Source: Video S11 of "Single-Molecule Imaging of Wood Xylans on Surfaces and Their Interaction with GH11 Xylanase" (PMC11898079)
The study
The authors use high-speed atomic force microscopy (HS-AFM) to image xylan, a plant cell wall polysaccharide, from birchwood and beechwood. They deposit it on bare mica (negatively charged) or on mica treated with the aminosilane APTES (AP-mica, weakly positive), and test what a xylan-cutting enzyme, a GH11 endoxylanase, does to it.

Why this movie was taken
It is the no-enzyme control for birchwood xylan on AP-mica. There are no cells and no fluorescent markers. The sample lies in sodium phosphate buffer, pH 6, and is scanned in tapping mode by a carbon tip of about 2 nm radius. Colour shows height, from black (0 nm) to white (above 10 nm); the raised objects are xylan. Single panel, about 150 × 150 nm, axes in nm. The printed clock runs from 0 to 36.2 s, about 0.2 s per distinct frame. Tip contact can distort objects, and their widths are overestimated.

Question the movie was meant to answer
What, if anything, happens to the size, shape and position of the xylan objects during repeated scanning without xylanase?

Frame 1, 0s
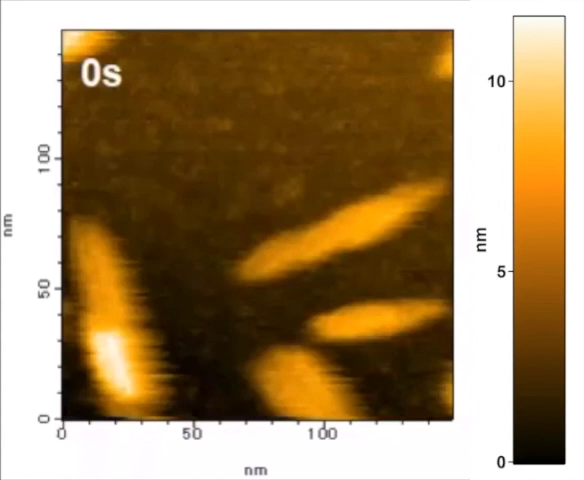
Birchwood xylan is a hemicellulose: a β-1,4-linked xylose backbone carrying scattered 4-O-methylglucuronic acid groups. In wood walls, xylan binds cellulose and helps connect it to the lignin-rich matrix. Extracted xylan usually loses its acetyl groups, so sparsely substituted stretches can pack together through hydrogen bonding and hydrophobic contact. At pH 6 the uronic acids should be negatively charged and hold xylan to the weakly positive AP-mica. A GH11 endoxylanase would cut within the backbone; with none present, this control asks how far adsorbed xylan stays put, or moves and deforms, under the tip alone.

At the start the xylan is adsorbed as separate elongated bodies with bare-looking substrate between them. Two tapered rods, about 90 and 50 nm long, lie near a broader body cut by the scan edge. They stand roughly 5 nm above the surrounding surface, whereas a single xylan chain is under 1 nm thick, so each is probably a bundle of several chains. The body on the opposite side carries a segment above 10 nm, perhaps stacked or folded xylan. Its ragged flank could mean loosely held material, or poor tip tracking over a tall object. One frame cannot show whether anything is moving.

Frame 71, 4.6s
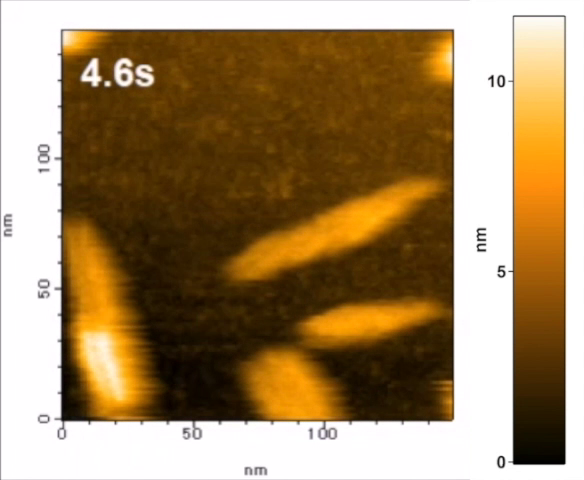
Without enzyme, the xylan bundles hold together and stay in place on AP-mica through roughly twenty scans. Both rods keep their length, tapered ends and height of about 5 nm above the surface, and the tall segment stays above 10 nm, with no sign of fraying, splitting or shortening.

All the bodies shift about 4 nm in the same direction, mostly within the first 2 s, while their spacing and angles barely change. Such a shared shift points to stage or sample drift; xylan sliding or being pushed independently should change those spacings. Drift also explains why more of the tall object at one edge comes into view, so its apparent gain is not growth.

Many weak contacts, between chains and between uronic acids and surface amines, probably resist the tip's force together. The tall body's ragged flank recurs on the same side in every scan, favouring poor tip tracking over loose material, though a short, mobile fringe remains possible.

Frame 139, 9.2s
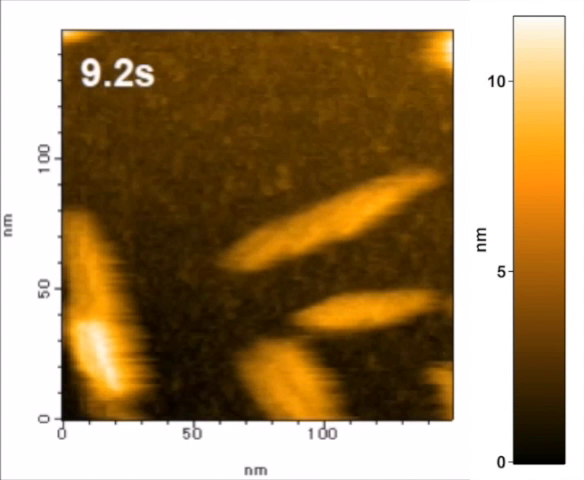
The xylan bundles still hold together after about 46 scans without enzyme. The two rods keep their length and tapered ends and stand about 5 nm above the substrate, and their small outline changes come and go between scans. The rods, the broad body and the tall body all read a little lower than near 4 s, by roughly 5 to 10%, and rise and fall in step. A change shared by bodies of such different thickness points to tapping force or height readout rather than xylan being worn away, though slow flattening of every body cannot be excluded. No gap opens in any bundle.

Position changes only collectively: all the bodies are nearly still at first, then shift another 4 nm or so, mostly after 7.6 s, keeping their spacing and angles. Drift again explains this better than xylan sliding over the amines, and it accounts for the extra material at one scan edge and the loss at another.

The segment above 10 nm keeps its abrupt upper step and about 25 nm length, and the step travels with the body. That makes it a fixed part of the xylan, probably a second bundle stacked or folded on a lower one, whose thinner continuation shows at both ends. Its crest varies in width from scan to scan, so a narrower crest now is not evidence of loss.

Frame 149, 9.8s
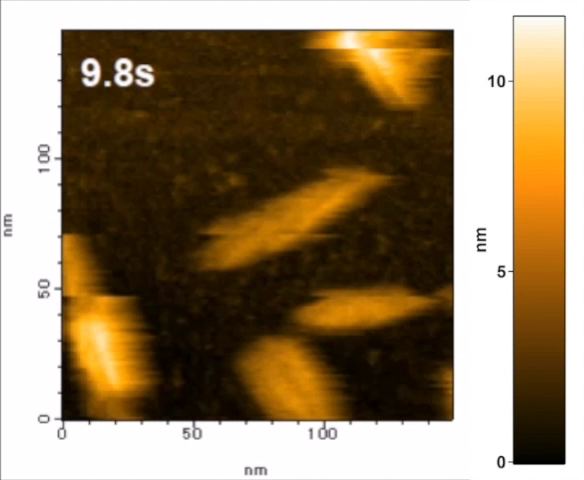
The xylan probably has not moved on the surface. Instead, the scan window jumped sideways in steps while this one scan was being recorded. The bundles hold still until 9.6 s, apart from about 2 nm of continued drift. Then the tall body and the short rod are offset along the same scan line, and the upper tip of the long rod shifts about 19 nm. A faint patch of substrate roughness beside it shifts equally, which xylan sliding over the amines would not cause. The lower bodies stay in place, presumably because they were scanned before the jump, which may be a deliberate repositioning.

The long rod's apparent shortening and steeper angle are therefore shear between scan lines, not compaction or cleavage. The tall body's upper part slips past the scan edge rather than detaching. A xylan body above 10 nm enters from the opposite corner, where its end was already visible, so it is not newly adsorbed. Rods and substrate read lower together, which suggests a height-baseline change rather than thinning.

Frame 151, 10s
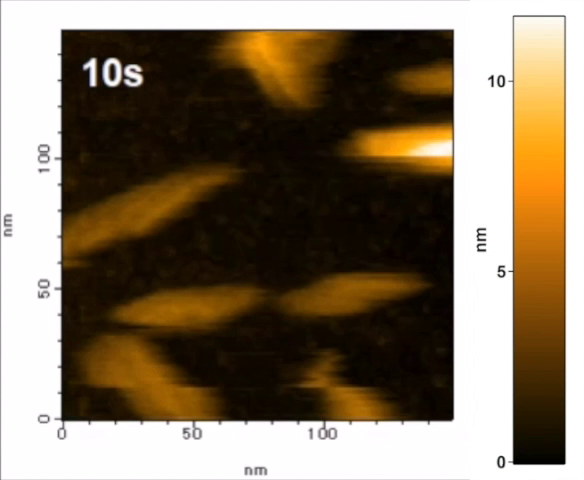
The xylan still shows no sign of moving over the surface; the scan window keeps shifting, in the same direction as before. The short rod, the broad body beneath it and the long rod are displaced together by roughly 50 to 70 nm, and the corner body by about 40 nm. The smaller shift there fits lines scanned last, after the previous jump had begun. Matching breaks in two bodies on the same scan line again indicate shear, not cleavage.

The tall stacked body and part of the long rod have left the view. A second tapered rod, about 55 nm long, now lies end to end with the short rod. The short rod has not split: it keeps its full length, and its neighbour's tip was already visible. So spindle-shaped bundles recur here, suggesting chains commonly pack this way.

Every xylan body now reads lower, not only in absolute height but above the substrate: the rods drop from nearly 5 nm to under 4 nm, and the corner body from above 10 to about 7 nm, while the substrate falls by less than 1 nm. A changed baseline alone cannot do that. Loss of chains from all bodies at once, with lengths unchanged, is unlikely; the tip probably taps harder or its height response changed, and soft bundles would flatten under a harder tap.

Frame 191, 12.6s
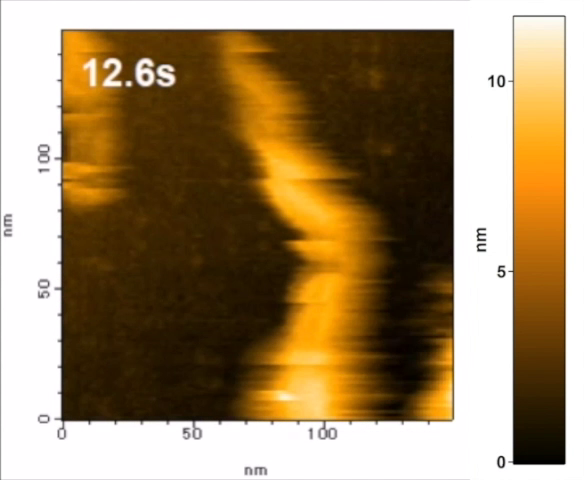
The xylan bundles still show no independent movement or cutting, but they regain height together before new surface comes into view. After a final sideways shift of about 15 nm they hold still from 10.4 to 11.2 s, and in that time all eight visible bodies grow taller by roughly a fifth, the rods from about 3.5 to above 4 nm. The earlier drop was therefore partly reversible and shared, as expected of a changing tapping force or height response rather than chains being lost or added.

The broken-looking xylan tip beside the end-to-end rods becomes continuous, supporting shear rather than cleavage. By 11.8 s both rods are displaced together by about 70 nm with their gap and angles preserved, so the scan window moved again; a further move by 12.6 s takes them out of view.

That tip proves to belong to a bent xylan body over 100 nm long, thicker than the rods and reaching about 10 nm at its far end. It is probably several bundles joined or overlapping at the bend, though one kinked bundle is possible. Its upper arm and the neighbouring broad body both look longer at 12.6 s, as expected if the window moved mid-scan, so the xylan has not extended. The notch at the bend changes from scan to scan, so it is not evidence of cutting.

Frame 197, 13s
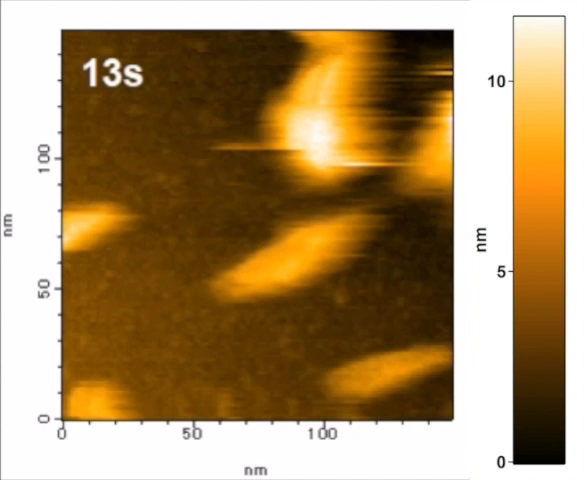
The xylan still shows no independent movement or damage, as the window travels along the bent body and past its end. That body stops abruptly in a blunt mass reading above 10 nm, probably several bundles piled or folded together, though streaks along the scan lines make its exact height and outline unreliable.

Beyond it, a separate xylan bundle looks stretched and notched at 12.8 s, then resolves by 13 s into a smooth, tapered rod about 70 nm long. Its main notch shared a scan line with a break in the xylan at the opposite edge, and both vanish together. The window was therefore moving during the scan; the rod was neither cut and rejoined nor compacted.

Another tapered rod, at least 45 nm long, enters nearby, strengthening the case that these chains commonly pack as spindles. The larger rod stands about 5.5 nm above the substrate and the smaller about 4 nm, so spindles of similar outline probably hold different numbers of chains. The substrate also reads about 1 nm higher than at 12.4 s, so part of their higher absolute reading comes from a baseline shift.

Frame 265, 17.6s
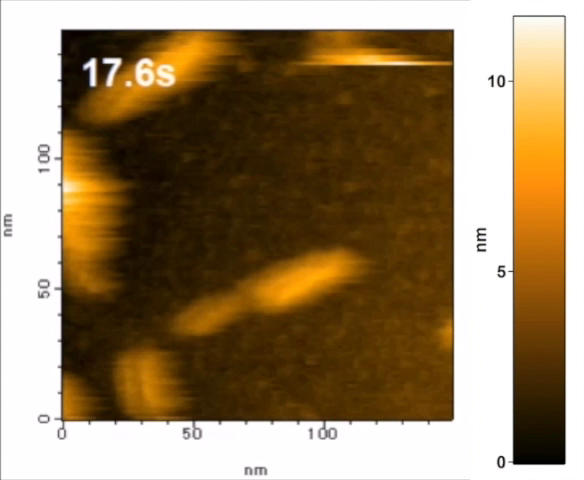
Most xylan bundles keep their shape while the scan window tours new surface, but the piled end of the bent body changes under the tip. Between 13 and 14.2 s its rounded blunt mass narrows to a slanting ridge: the part standing above 5 nm shrinks by nearly a third, while the rod just below keeps its height of almost 6 nm. Loosely stacked xylan was probably pressed down or pushed aside, although streaks there show that tracking is poor, and the body leaves view before any recovery could be seen.

From 13 to 15.2 s the known rods shift together by about 60 nm, revealing a junction where several bundles meet. One arm reads lower than its neighbours, so these are probably separate bundles touching or overlapping; xylan chains are not known to branch their backbones into such structures. By 16 s the junction's long arm and a cut-off rod tip have moved sideways together by about 90 nm, a window jump that exposes the rest of that rod.

The rod is about 45 nm long and joins end to end with a thinner bundle. At 16.8 s the pair looks squashed, but nearby bodies flatten too, as expected if the window moved across the scan lines; by 17.6 s it has regained its outline. From 14.6 to 15.4 s isolated rods and junction alike rise and fall by about a tenth in step, so those height swings belong to the measurement rather than to one bundle.

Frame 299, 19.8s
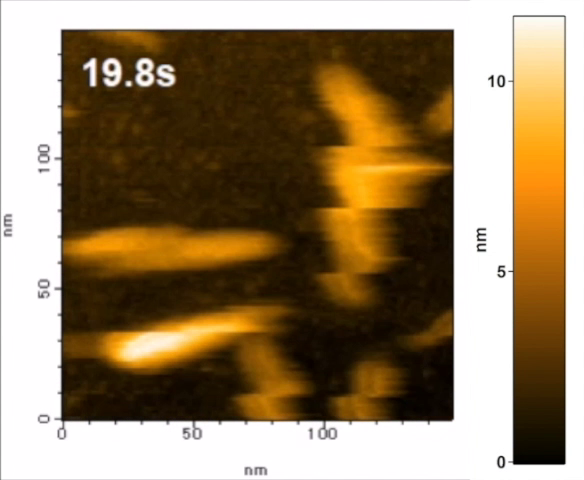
One thick xylan body changes locally while the rest of the adsorbed population keeps its arrangement. The body previously cut by the edge proves to be a thick spindle about 100 nm long. A broad patch about 10 nm high bulges from its flank in every scan through 19.2 s. At 19.4 s the patch drops by more than 1 nm and the bulge draws in by about 5 to 9 nm, leaving a narrow streak along the scan lines beside it. The spindle's own ends and the neighbouring bundles hardly change in that scan, which argues against a blunted tip or a changed height scale. The tip probably pressed down or displaced a loosely held upper bundle, with the streak its mobile remnant, although altered tracking at that spot remains possible.

The other bundles hold still until 18.2 s; then the known rods shift sideways together by about 70 nm by 18.8 s. At 19.8 s the shift grows from about 15 nm for bodies scanned first to nearly 60 nm for those scanned last. Breaks about 25 nm apart cross several bodies at shared heights at 18.6 and 19.8 s, but vanish between. That fits stepwise window motion, not cleavage and rejoining.

A neighbouring bundle above 10 nm keeps its height and meets a lower one at its end. Another rod, over 80 nm long, is probably two bundles lying partly side by side.

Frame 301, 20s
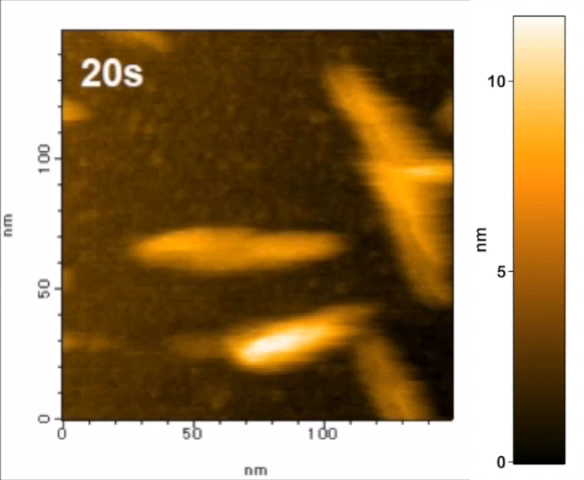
The xylan bundles still show no independent movement or cleavage; this scan restores their true outlines. The thick spindle's breaks vanish, leaving one slanted body about 100 nm long. Xylan near the top of the view shifts only about 4 nm, the middle rod about 25 nm, and the tall bundle and its lower partner about 45 nm. That graded shift fits a window that moved stepwise during the previous scan and then settled, so the spindle's upright angle at 19.8 s was shear.

With both ends visible, the middle rod is about 80 nm long, and a step in its outline supports two bundles lying partly side by side. The tall bundle stays above 10 nm, with a thin segment at its opposite end, probably containing far fewer chains.

The spindle's high patch has not come back, although part of its flank is now beyond the scan edge. The streak stays at the same place along the body, favouring a loosely held piece of xylan left there over random tip noise, though poor tracking remains possible.

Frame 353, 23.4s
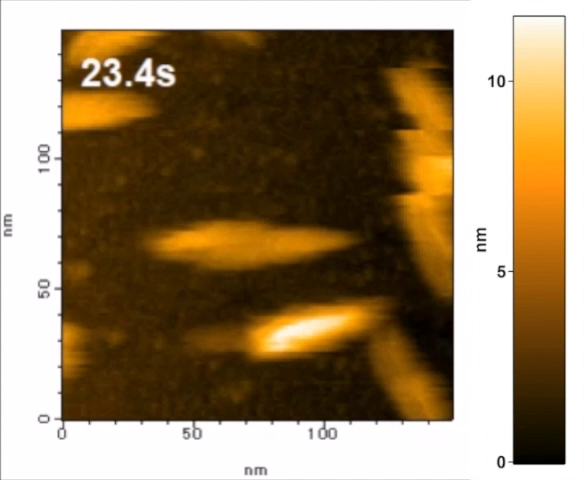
The xylan bundles stay together and attached through about 16 more scans without enzyme, until the scan window begins to move again. Until 23.2 s they share only a slow drift of several nanometres, and the middle rod's height stays within a few percent of 4.7 nm. At 23.4 s the thick spindle looks cut into offset pieces, but one break shares a scan line with the abrupt edge of another xylan body across the view. The middle rod and tall bundle barely move, while bodies scanned after them shift in steps of up to about 20 nm, so this again fits stepwise window motion rather than cleavage.

The spindle's high patch does not recover in its visible part. The streak travels with the body and broadens slightly by 22.8 s, but it stays clearly lower than the patch seen up to 19.2 s. Some four seconds without recovery make a lasting local rearrangement of stacked xylan more likely than a passing tracking error.

The middle rod shortens only from about 76 to 73 nm at a fixed height level, as one blunt end narrows to a point. Its outermost chains may have been pressed or shifted slightly, although tip tracking could also change the outline.

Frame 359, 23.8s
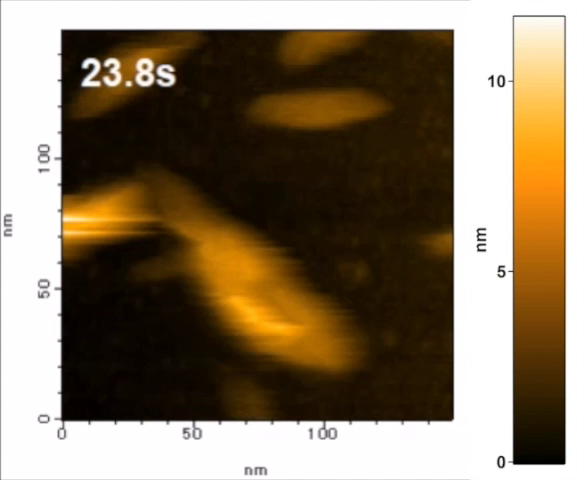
The xylan bundles show no cleavage or independent sliding; the moving scan window brings a new, larger assembly into view. The middle rod is displaced by about 65 nm at 23.6 s, then another 40 nm or so. The rod formerly cut by the edge shifts about 70 nm, then 18 nm, and keeps its tapered outline and length of about 50 nm. The unequal steps fit lines recorded at different moments during the move.

The new assembly looks cut into offset blocks at 23.6 s, but one break shares a scan line with the tall bundle's edge. By 23.8 s it is one continuous body over 100 nm long, so the blocks were shear. A ridge along its flank suggests several bundles lying side by side. Another bundle meets its narrow end, where isolated bright scan lines could reflect loosely held xylan or poor tip tracking.

Rods and substrate both read lower at 23.8 s, but the rod also loses about a quarter of its height above the substrate, from about 4.3 to 3.1 nm, with no loss of length. A changed baseline explains only part of this; a harder tap flattening the xylan, or a weaker height response, probably explains the rest.

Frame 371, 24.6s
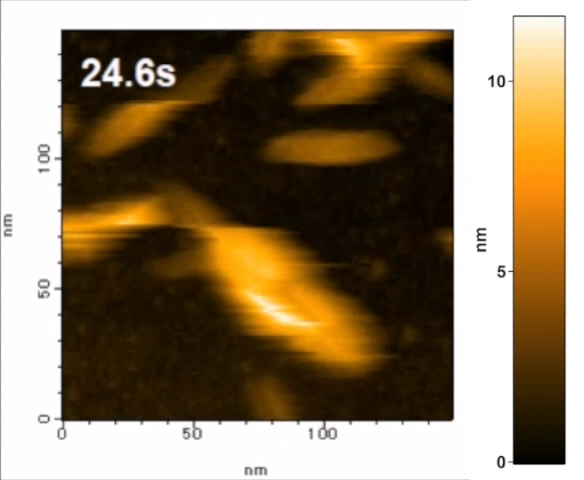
The xylan bundles stay bound and uncut; only the scan window moves. Until 24.4 s they share a sideways drift of several nanometres. At 24.6 s the large assembly's lower end has hardly moved, but the rod above it appears about 15 nm nearer. The assembly looks pinched at its neck, and a neighbouring bundle looks severed. Each break shares a scan line with a matching edge in other xylan, so the window jumped mid-scan rather than the chains parting. Several bundles also come into view where they meet or overlap, with a crest near or above 10 nm.

The assembly and the separate rod change height in the same proportion. Both rise at 24 s, fall at 24.2 s and rise again at 24.4 s, by well over a tenth each way; the assembly's ridge swings between about 8 and above 10 nm, the rod between about 3 and 4 nm. The ridge looks more variable only because it is taller. A shared, reversible swing points to tapping force or height response acting on all the xylan, not to weakness of the stacked assembly, and no lasting loss follows.

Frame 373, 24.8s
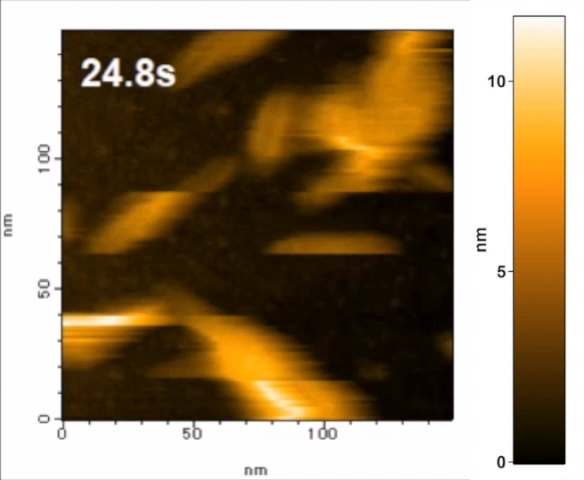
The xylan bundles show no sign of being cut or of sliding independently, although many look truncated in this scan. The assembly, its neighbouring bundle and the rod are all displaced together by about 37 nm, with little sideways change. The rod keeps its length of about 50 nm but seems to lose half its width. Its flat edge shares a scan line with the blunt end of the neighbouring bundle, so the moving window probably skipped part of both. Such breaks now recur every 24 nm or so across unrelated bodies, a regularity expected of stepwise repositioning but not of chain scission.

The assembly's ridge stays above 10 nm, so its stacked xylan shows no lasting collapse. The narrow band above 10 nm on its neighbour is too brief to count as added xylan.

The crest seen at the edge proves to belong to a large junction where several bundles meet around a broad mass about 7 to 8 nm high, probably an overlapping pile.

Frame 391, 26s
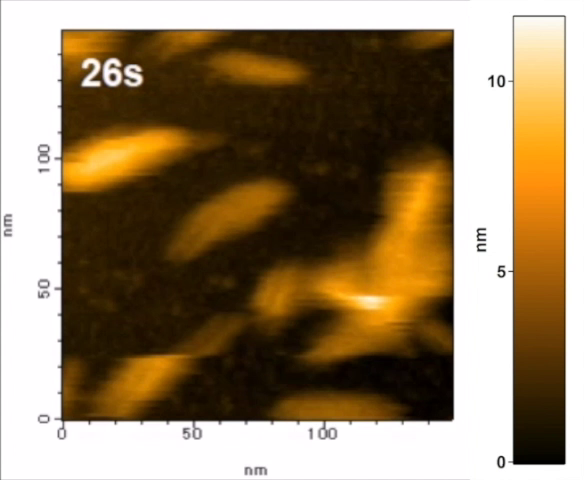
The xylan bundles remain intact and hold still from 25 to 25.6 s, before the scan window moves again. The truncated rod regains its full width at 25 s while keeping its length of about 50 nm, confirming that its flat edge was not xylan loss. By 26 s the upper spindle has shifted by about 63 nm, the junction 58 nm and the rod just under 50 nm, nearly all in one direction. This graded shift again fits stepwise window motion. The spindle, now fully in view, is an intact bundle about 55 nm long, and the junction's thick arm ends in view rather than continuing.

From 25 to 25.6 s the isolated rod, spindles and junction all lose about a tenth of their height together, so this fall is not special to the junction. What is special is its crest, which changes place between scans even while the window is still, then reads near or above 10 nm again at 26 s; the rod's outline stays smooth. Overlapping bundles probably have fewer direct contacts with the amines and shift or yield slightly under the tip, although uneven tracking over steep xylan could look the same. No material visibly leaves the pile.

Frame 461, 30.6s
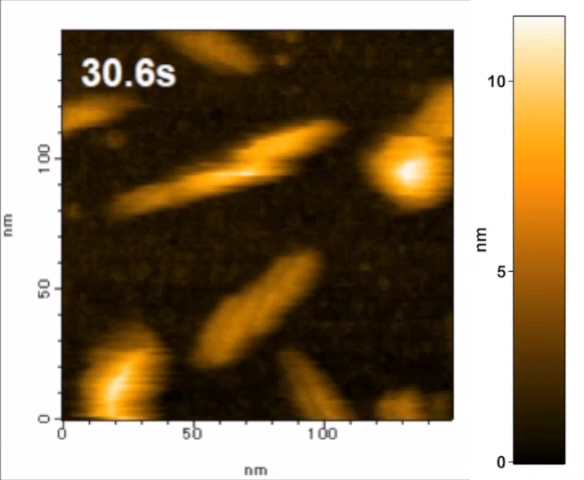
The xylan bundles still show no cleavage or independent sliding. They hold almost still from 26.2 through 28.2 s, and the rods, spindles and junction rise and fall together by up to about 8%. Once that shared swing is allowed for, the isolated rods vary by only about 2%, but the junction's crest still varies by about 6%, changes place and finally reads as two bands above 10 nm. So overlapping xylan does behave differently, either yielding under the tip or being poorly tracked. The junction then leaves the centre of view, so whether it settled cannot be tested. The stub beside it proves to hold two parallel ridges, probably bundles lying side by side.

The window then tours new surface, passing another body above 10 nm from which thinner bundles extend (28.6 to 29.6 s). Between 29 and 30.6 s, the junction's thick arm and a small rod far from it both move about 110 nm sideways, in unequal steps, as expected of a stepwise window move rather than sliding chains.

A body about 95 nm long looks like two staggered bundles overlapping, tallest where they meet; the stagger recurs at 29.8 and 30.6 s. A compact mass above 10 nm may be piled or coiled xylan, but it is continuous with an arm leaving the field, so it may be the tall end of a longer body.

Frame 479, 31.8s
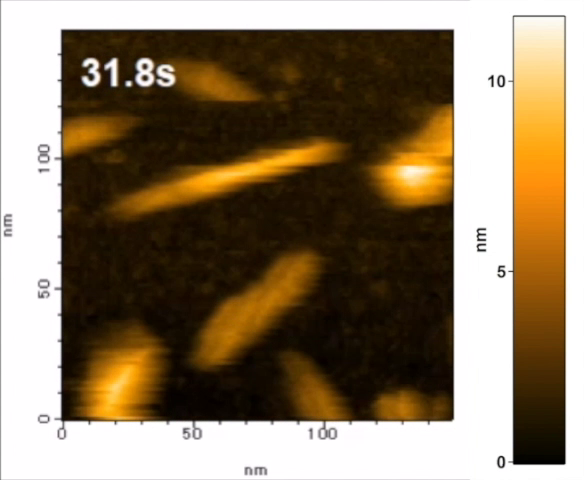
The xylan bundles hold together and stay in place through 31.6 s, and the apparent straightening of the staggered pair at 31.8 s is probably not a rearrangement. The pair keeps its stagger in every scan up to then, supporting a real side-by-side overlap. In the last scan its lower end is unchanged, but its upper end, a rod nearby and the xylan above the compact mass all appear about 8 nm lower. The compact mass loses its rounded top along the scan line where the pair's stagger vanishes, so a mid-scan window jump probably skipped that strip in both. The flat edge on the uppermost rod, about 25 nm farther up, fits another such step.

The overlap's crest and the streaked end of one bundle vary between scans without progressive loss, so that end may yield slightly under the tip or be poorly tracked. The broad rod keeps its length of about 65 nm and shows faint lengthwise ridges, perhaps thinner bundles packed in parallel.

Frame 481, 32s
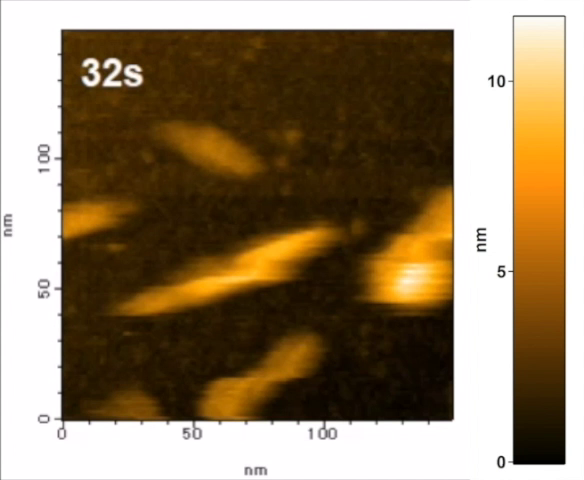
The xylan pair regains its stagger within one scan, so its straightening at 31.8 s was not a rearrangement and the two bundles probably still overlap side by side. Its upper end now moves by about 32 nm and its lower end by about 40 nm. Adding the earlier 8 nm shift of the upper end, both have travelled the same distance, as expected if the scan window moved in steps and no bundle slid or rotated.

The compact mass shows the same 32 and 40 nm offsets and keeps its crest above 10 nm, so this piled xylan shows no collapse. The uppermost rod also regains its tapered outline, about 45 nm long, confirming that its flat edge was not a cut.

The broad rod now looks offset partway along, probably because its lower part was recorded at a different stage of the move. One scan cannot prove that, but a clean break in these packed chains is less likely. The tall body near the edge reads lower only because its lower shoulder remains in view.

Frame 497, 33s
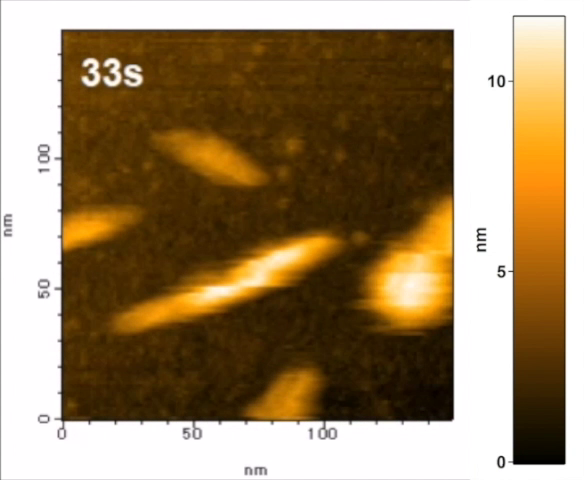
The xylan stays put and uncut once the scan window settles, but all of it fluctuates in measured height. By 32.2 s the broad rod's visible end has shifted about 12 nm, against roughly 4 nm for bodies farther up, and it looks smooth and wider. That supports shear, although most of the apparent break is now out of view. The compact mass regains a rounded base, so its flat lower edge was not lost material. Afterwards the bodies drift together by only about 1 nm, and the pair keeps its stagger throughout.

The pair's overlap rises above 10 nm at 32.4 s, falls at 32.6 s and is above 10 nm again by 32.8 s. The compact mass, the broad rod and the thin isolated rod all follow the same rhythm and in nearly the same proportion, about 5 to 8% each way, so the thick bodies only look more variable because they have more height to lose. This shared rhythm suggests a varying tapping force or height response acting on every body. Chains being added, lost or repacked would be unlikely to synchronise separate bodies.

